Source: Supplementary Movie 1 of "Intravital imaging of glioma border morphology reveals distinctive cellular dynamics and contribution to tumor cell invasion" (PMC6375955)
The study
The authors implant brain tumor initiating cells derived from patients with IDH-wild type glioblastoma into the brains of immunodeficient NSG mice. They image the tumors in sedated mice through a cranial window by multiphoton microscopy, and track single tumor cells in the tumor core and at different kinds of tumor border.

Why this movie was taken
It shows individual cells at the "invasive margin", the authors' name for a border where multicellular groups protrude from the tumor into the brain. The cells are line BTIC-10 and express H2B-Dendra2, which labels nuclei (green). Blue is probably the second harmonic (collagen) channel, as elsewhere in the paper; the movie legend does not say. Tumor core is towards the top, brain parenchyma towards the bottom. Coloured arrowheads each follow one cell. Single panel; the printed clock runs from 0 to 630 min over 8 frames (about 90 min apart if evenly spaced). Scale bar 30 µm.

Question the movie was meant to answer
How do individual tumor cells at the invasive margin move over time, relative to the tumor core, the brain parenchyma and each other?

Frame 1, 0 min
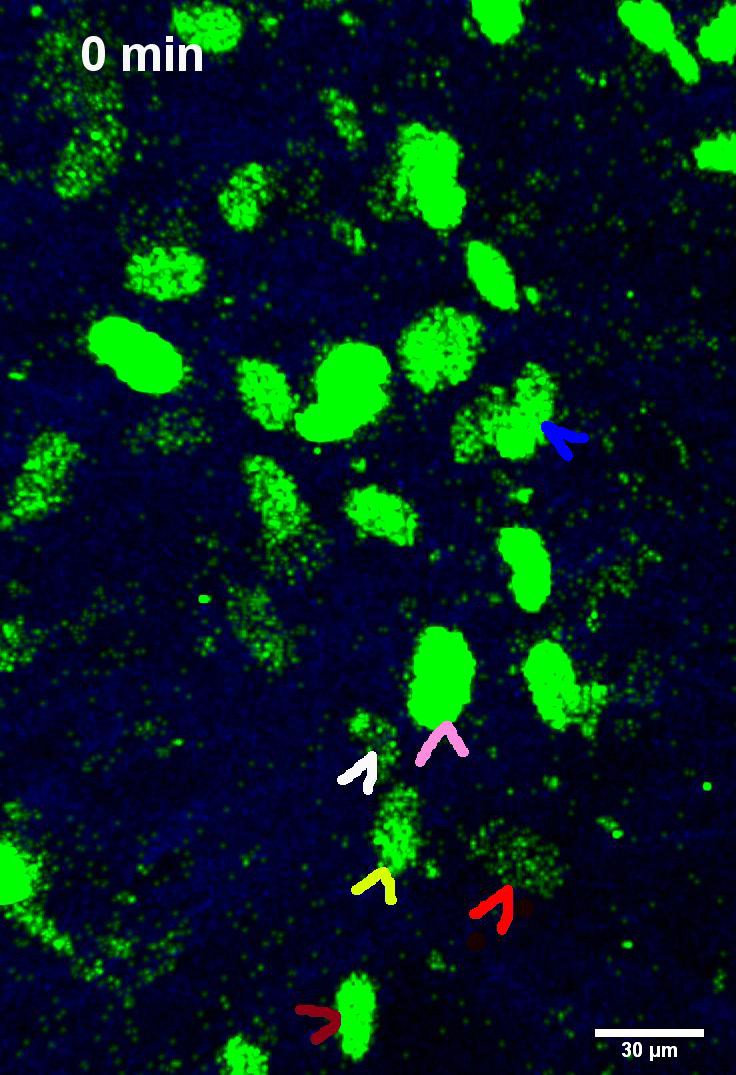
Patient-derived glioblastoma cells here sit at an invasive margin, where a multicellular group pushes out of the tumor into mouse brain. Each cell carries H2B-Dendra2 in its chromatin, so only tumor nuclei are seen; their cell bodies and protrusions, and the host neurons, glia and vessels between them, are dark. In other work, glioma cells invade by extending a leading process through the tight spaces of the neuropil or along vessels and fibre tracts; the nucleus then deforms and actomyosin contraction at the cell rear carries it forward in a jump [PMC5293275]. Nuclear position is therefore a good readout of net cell movement, though it misses probing by the processes.

At this moment the margin is a loose gradient rather than a sharp edge: nuclei are frequent on the core side and thin out toward the parenchyma, with gaps between most of them. Several near the front, including three of the six marked cells, are elongated roughly along the core-to-brain axis, which suggests but cannot prove alignment with a migration path. No collagen fibres stand out in the probable second harmonic signal. Nuclei differ greatly in brightness, probably from both reporter level and depth, so a dim one need not be unhealthy.

The movie will test whether these cells advance together, wander individually, or turn back toward the core.

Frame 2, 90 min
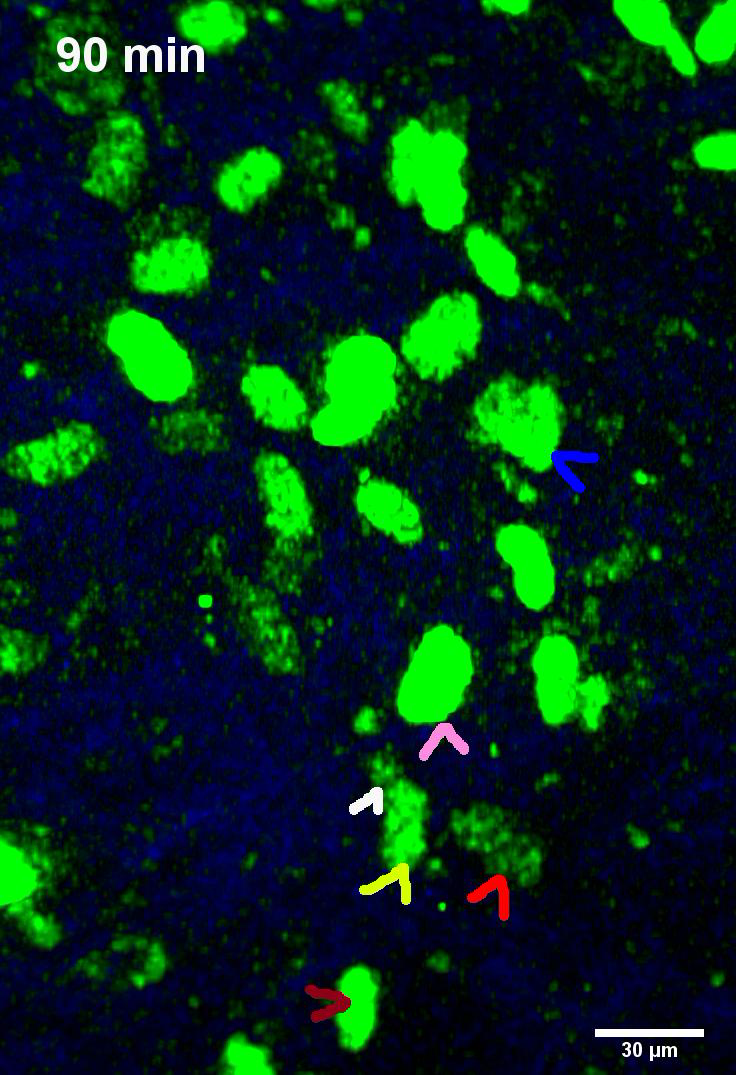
The front cells move individually over these 90 min, not as an advancing sheet. The white-marked nucleus makes the clearest outward step, roughly 10 µm toward the parenchyma, and now abuts the yellow-marked one. The blue-marked nucleus also shifts outward, by several µm. The red-marked nucleus instead moves about 7 µm sideways and slightly coreward, while the pink, yellow and dark-red ones have little net displacement, only a few µm, which is near the shifts seen across the tissue and not safely migration.

Several nuclei turn nearly in place: the pink-marked one tilts, and one at the core-side flank swings from steep to almost flat. Their cells are probably reorienting or being squeezed by neighbours while the nucleus stays lodged, though tilting in depth could look similar.

Such unequal steps would fit nuclear movement that is intermittent and timed separately in each cell, but one interval cannot show pauses. The white and yellow nuclei's closeness is not proof of contact, as cell bodies are unlabelled and depth is uncertain.

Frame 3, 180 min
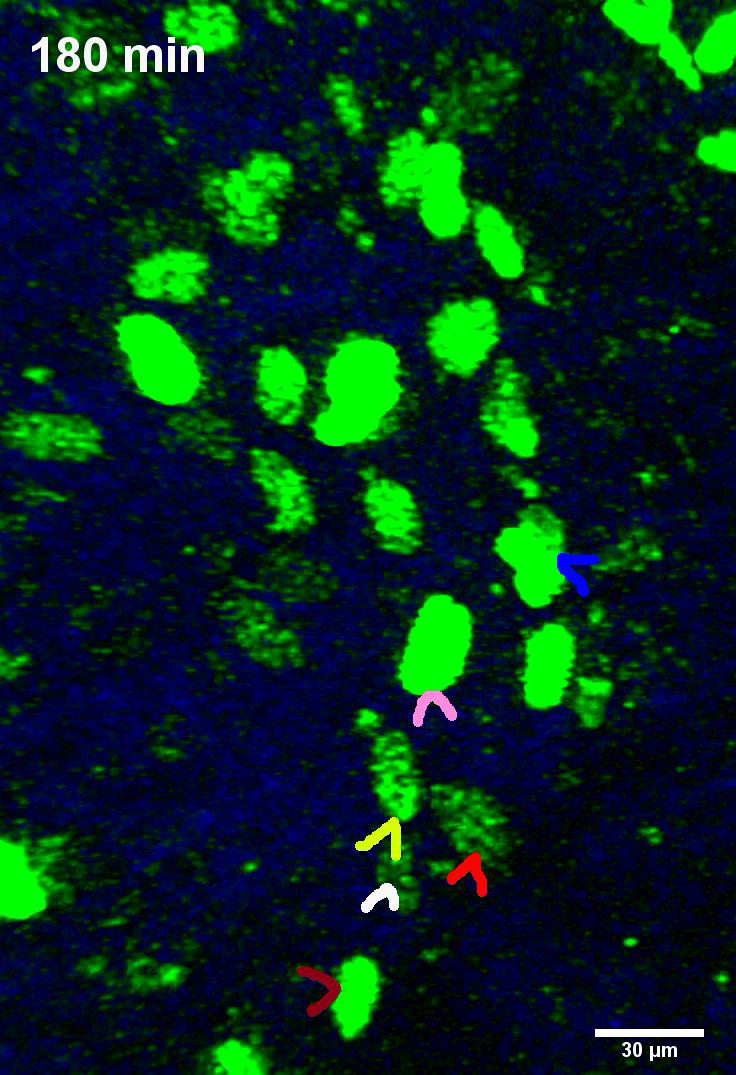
Two cells now make fast outward runs while neighbours stay put or back up, so traffic at this margin goes both ways. The blue-marked nucleus advances about 30 µm toward the parenchyma, averaging near 20 µm/h after only several µm in the previous interval. It leaves a narrower body about 27 µm long behind, brighter at its outward end, so the earlier broad shape held at least two overlapping cells; it now overlaps the next nucleus ahead. The white-marked nucleus travels about 25 µm and passes the yellow-marked one, which shifts some 12 µm coreward. With sparse sampling, this exchange rests on the authors' tracking.

The pink-marked nucleus also moves coreward, by about 8 µm, and the red one about 9 µm diagonally, coreward and sideways, while the dark-red one hardly moves. A rigid tissue shift cannot explain such opposed steps.

The blue cell's burst supports intermittent nuclear movement, as in the saltatory migration described for glioma elsewhere. Following the same line as neighbours could mean a shared low-resistance path, but vessels and fibres are unlabelled. The white nucleus is dim, perhaps passing at another depth.

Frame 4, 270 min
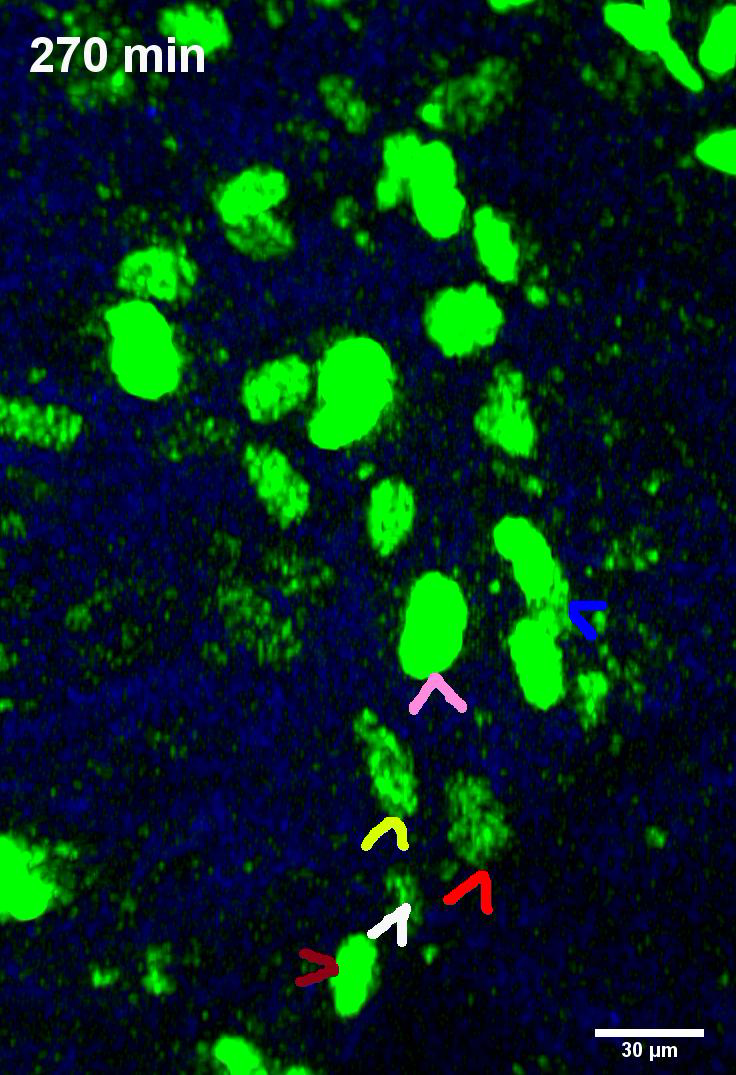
The blue-marked cell keeps invading while the white-marked one stalls, which gives the first clear pause after a run. The blue nucleus, the dimmer of the overlapping pair, slips alongside a brighter nucleus and travels about 15-20 µm outward, into the space between that nucleus and the next one ahead. The bright nuclei hardly advance but become more slanted, perhaps pushed aside as it passes. This fits a shared narrow path, though the nuclei may lie at different depths.

The white nucleus, after its 25 µm run, moves only a few µm, as expected if nuclear movement is intermittent. The dark-red nucleus, nearly still until now, shifts about 6 µm coreward and closes the gap to it. The pink one backs up by a similar amount for a second interval, while yellow and red change little. Net outward progress therefore comes from one marked cell.

Nearer the core, one nucleus swings well away from upright almost in place, so cells can reorient without travelling.

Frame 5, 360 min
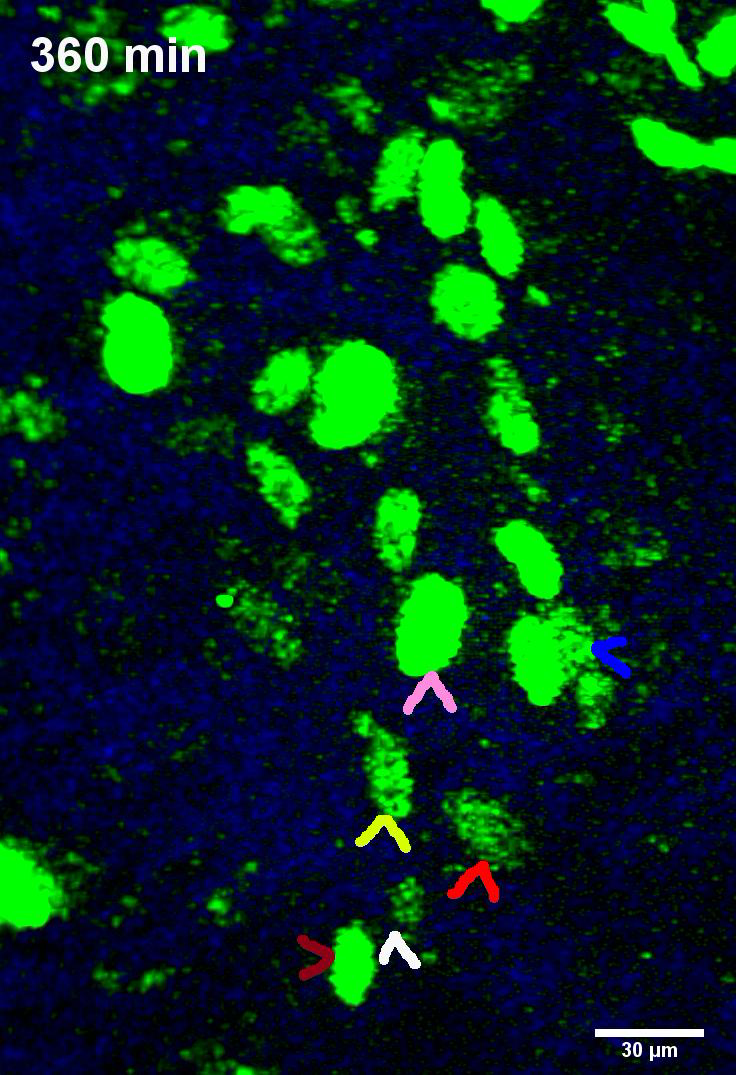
The invasive margin has become quieter, with only the blue-marked cell still clearly advancing, and more slowly. Its dim nucleus moves about 10 µm outward and sideways, leaving the gap between the two bright nuclei to lie along the flank of the leading one. Its successive steps of about 30, 15-20 and 10 µm suggest the run is winding down, perhaps because the path ahead is obstructed or because the cell must build a new leading process. The bright nuclei stay nearly in place, so it is passing them rather than driving a file of cells forward.

The white-marked nucleus pauses for a second interval, the pink one stops backing up, and the other marked nuclei shift only about 3 µm or less.

Motility persists elsewhere. On the core-side flank, an elongated nucleus extends roughly 18 µm farther into view, across the core-to-brain axis, although overlapping nuclei could exaggerate its length. One dim nucleus in a core-side pair slides about 9 µm sideways. Cells behind the front are thus moving without advancing the margin.

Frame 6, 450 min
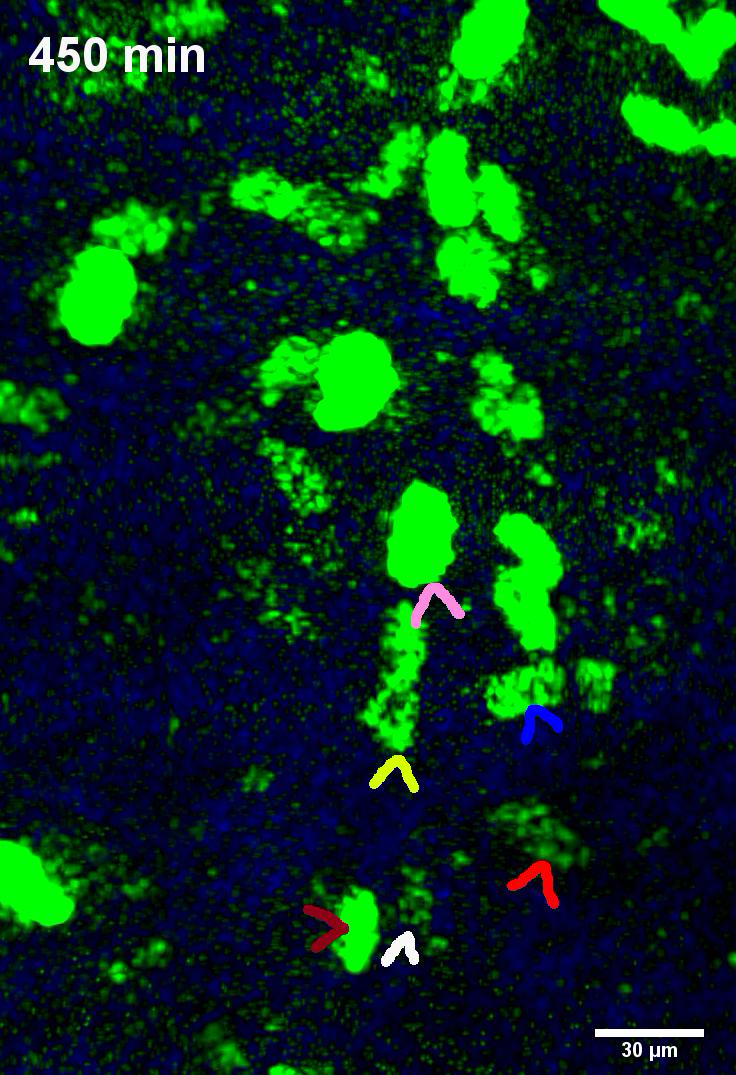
Motility at the margin picks up again, and most of it is directed coreward or sideways. The pink-marked nucleus makes the largest coreward step so far, about 25 µm. The dimmer nucleus formerly behind it is gone from that spot, and one now lies ahead of it, overlapping the yellow-marked nucleus end to end. The two may have swapped places, but a change in depth could also explain this.

The yellow nucleus backs up about 15 µm and the dark-red one about 10 µm, more than the roughly 3 µm tissue shift. The red one slides about 15 µm sideways, and the white one stays paused. Unmarked cells join in: the large bright nucleus on the core-side flank moves about 17 µm coreward and outward to the side, and another core-side nucleus moves about 10 µm coreward to join two neighbours in a compact trio. A bright nucleus at the core edge reaches the other way, more than 15 µm farther toward the margin.

The blue-marked cell crosses diagonally, by about 18 µm, to lie ahead of the leading bright nucleus, which retreats about 15 µm against its follower. Its run had therefore not ended, if the authors' tracking through the overlap is right.

So many coreward steps at once could reflect cells repolarizing or local recoil of the tissue; the near-stationary large nucleus between them argues against a shift of the whole field. The dim nuclei's patchiness is probably image noise, not chromatin fragmentation.

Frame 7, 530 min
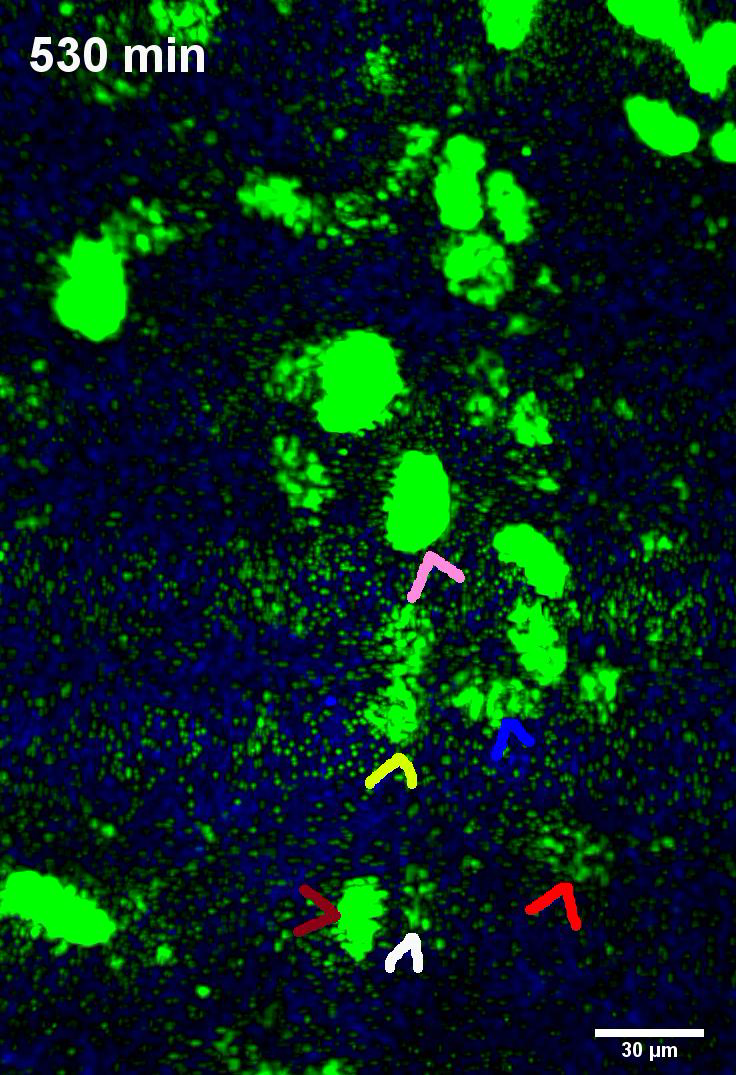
The margin stays active, but cells take separate, modest steps in different directions, and none makes a long invasive run. The pink-marked nucleus moves coreward again, by about 9 µm, so its retreat has persisted beyond one interval and probably reflects a cell polarized toward the core. The yellow nucleus and the dim one overlapping it stay put, which opens a gap behind the pink cell: they were not retreating as a linked group.

The blue-marked nucleus shifts about 8 µm, mostly sideways, ahead of the bright pair, perhaps searching for another route. The leading bright nucleus moves outward again by about 10 µm and separates from its follower, so its earlier retreat was temporary and the close contact gave no sign of lasting attachment. The red-marked nucleus drifts about 9 µm sideways and outward. White and dark-red stay within about 4 µm, close to the roughly 3 µm tissue shift.

The long body left where the blue cell started now resolves into a brighter nucleus and dimmer material about 14 µm away. Its two ends already differed in brightness, so overlapping nuclei moving apart is likelier than a division, and no mitotic figure is seen. A nucleus on the flank nearest the parenchyma moves about 10 µm farther into view, across the core-to-brain axis. Noisier imaging makes the dim nuclei grainier, so their fading is not evidence of cell death.

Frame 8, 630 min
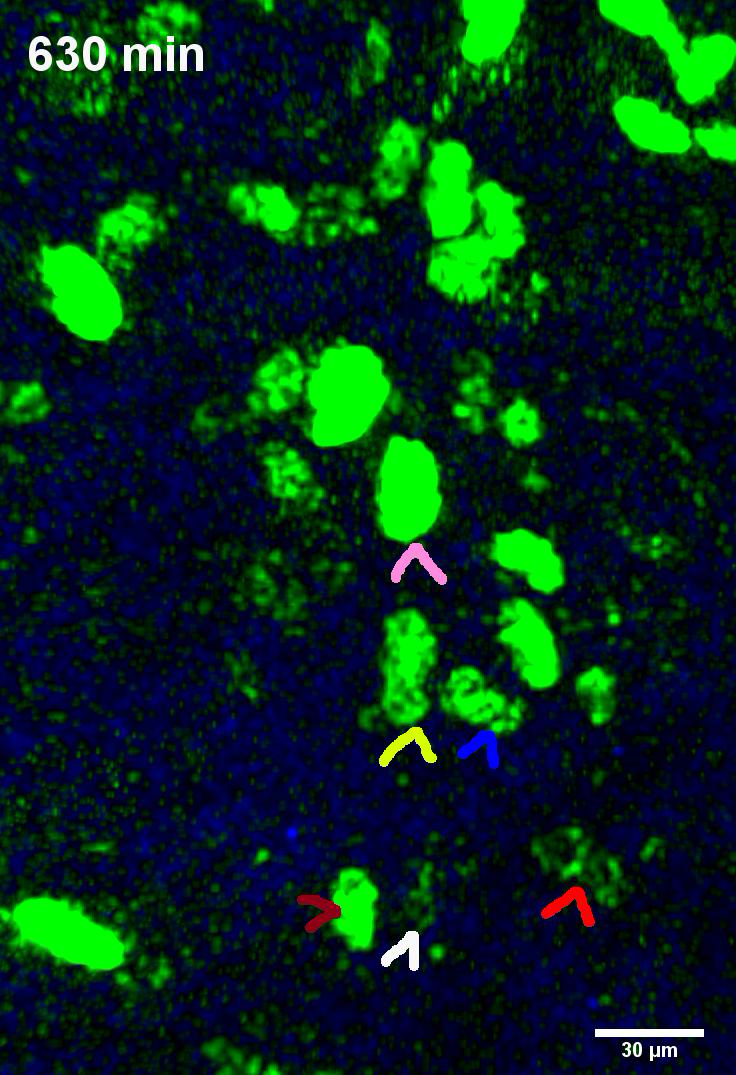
The margin slows in this last interval, with no marked cell moving more than about 8 µm although the clock gives them 100 min. The blue-marked nucleus tilts but moves no more than the roughly 3 µm tissue shift, so its search for a new route, if it was one, shows no progress. White and dark-red also stay put. The yellow-marked nucleus still edges about 7 µm coreward, overlapping further with the dim nucleus behind it, so the two now look like one body about 30 µm long. Red drifts about 6 µm farther sideways and outward. The pink-marked nucleus edges about 4 µm coreward and closes on the large bright nucleus behind it, which shifts slightly outward.

Motility persists in unmarked cells. The nucleus on the parenchymal flank moves about 8 µm farther in and outward, while a core-side flank nucleus tilts almost in place. The dim nuclei look smoother now that the image is less noisy, which supports noise rather than fragmentation as the cause of their graininess.

Over the movie, blue and white gained ground outward, while pink, yellow and dark-red retreated. The cells moved individually in intermittent, bidirectional steps, probably repolarizing independently, rather than as a coordinated front.

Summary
Glioblastoma cells at this margin move individually, in intermittent steps whose timing and direction differ between neighbours. H2B-Dendra2 shows only their nuclei; the processes and actomyosin contraction that move nuclei in other glioma studies are not seen here. By 180 min the blue- and white-marked cells had made outward runs of about 30 and 25 µm. White then largely paused, while blue slid past two brighter nuclei until about 450 min, then moved mainly sideways. Pink, yellow and dark-red cells moved coreward, most strikingly between 360 and 450 min, when pink covered about 25 µm. By 630 min steps were small, with only yellow and red still shifting by 6-7 µm. Net shifts were roughly 75 µm outward for blue, 40 µm outward for white, and 50, 40 and 30 µm coreward for pink, yellow and dark-red. Red ended about 17 µm sideways. The large bright nucleus nearer the core stayed nearly still, so tissue drift cannot explain these paths. Independent repolarization probably underlies them.

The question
Individual cells move both ways: two of six marked cells went toward the parenchyma, three toward the core, and one sideways. They also pass one another and separate after close approach, so they do not advance as a sheet or a linked file. The movie answers this clearly for most marked cells and partly for the margin as a whole. The 0 and 180 min frames show the outward runs, 360 and 450 min the coreward moves, and 0 against 630 min the net result. Limits are the few, author-chosen cells, gaps of about 90 min, uncertain depth, and overlaps where white passes yellow, blue passes the bright pair, and yellow merges with a dim neighbour.

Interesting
1. Many cells moved coreward together between 360 and 450 min: pink, yellow, dark-red, the leading bright nucleus of the pair, and two unmarked nuclei on the core side, one by about 17 µm. A shared chemical cue or local tissue recoil could synchronize them. Confidence is low, because it happened once, the large bright nucleus among them hardly moved, and blue and a core-edge nucleus went the other way. Faster volumetric imaging with labelled vessels as landmarks would separate migration from recoil.

2. On the core side, a nucleus moved about 25 µm coreward and joined two others in a compact trio by 450 min, still together at 630 min. Cells may regroup by adhesion behind the front. The closeness is clear in projection, but contact is a guess. Membrane labels and blocking cadherins or gap junctions would test it.

3. The blue cell passed the bright pair along nearly the same line, suggesting a shared low-resistance path. Confidence is moderate for the passage, if the tracking is right, and low for the path. Labelling vessels and myelin, then following later cells, would test it.

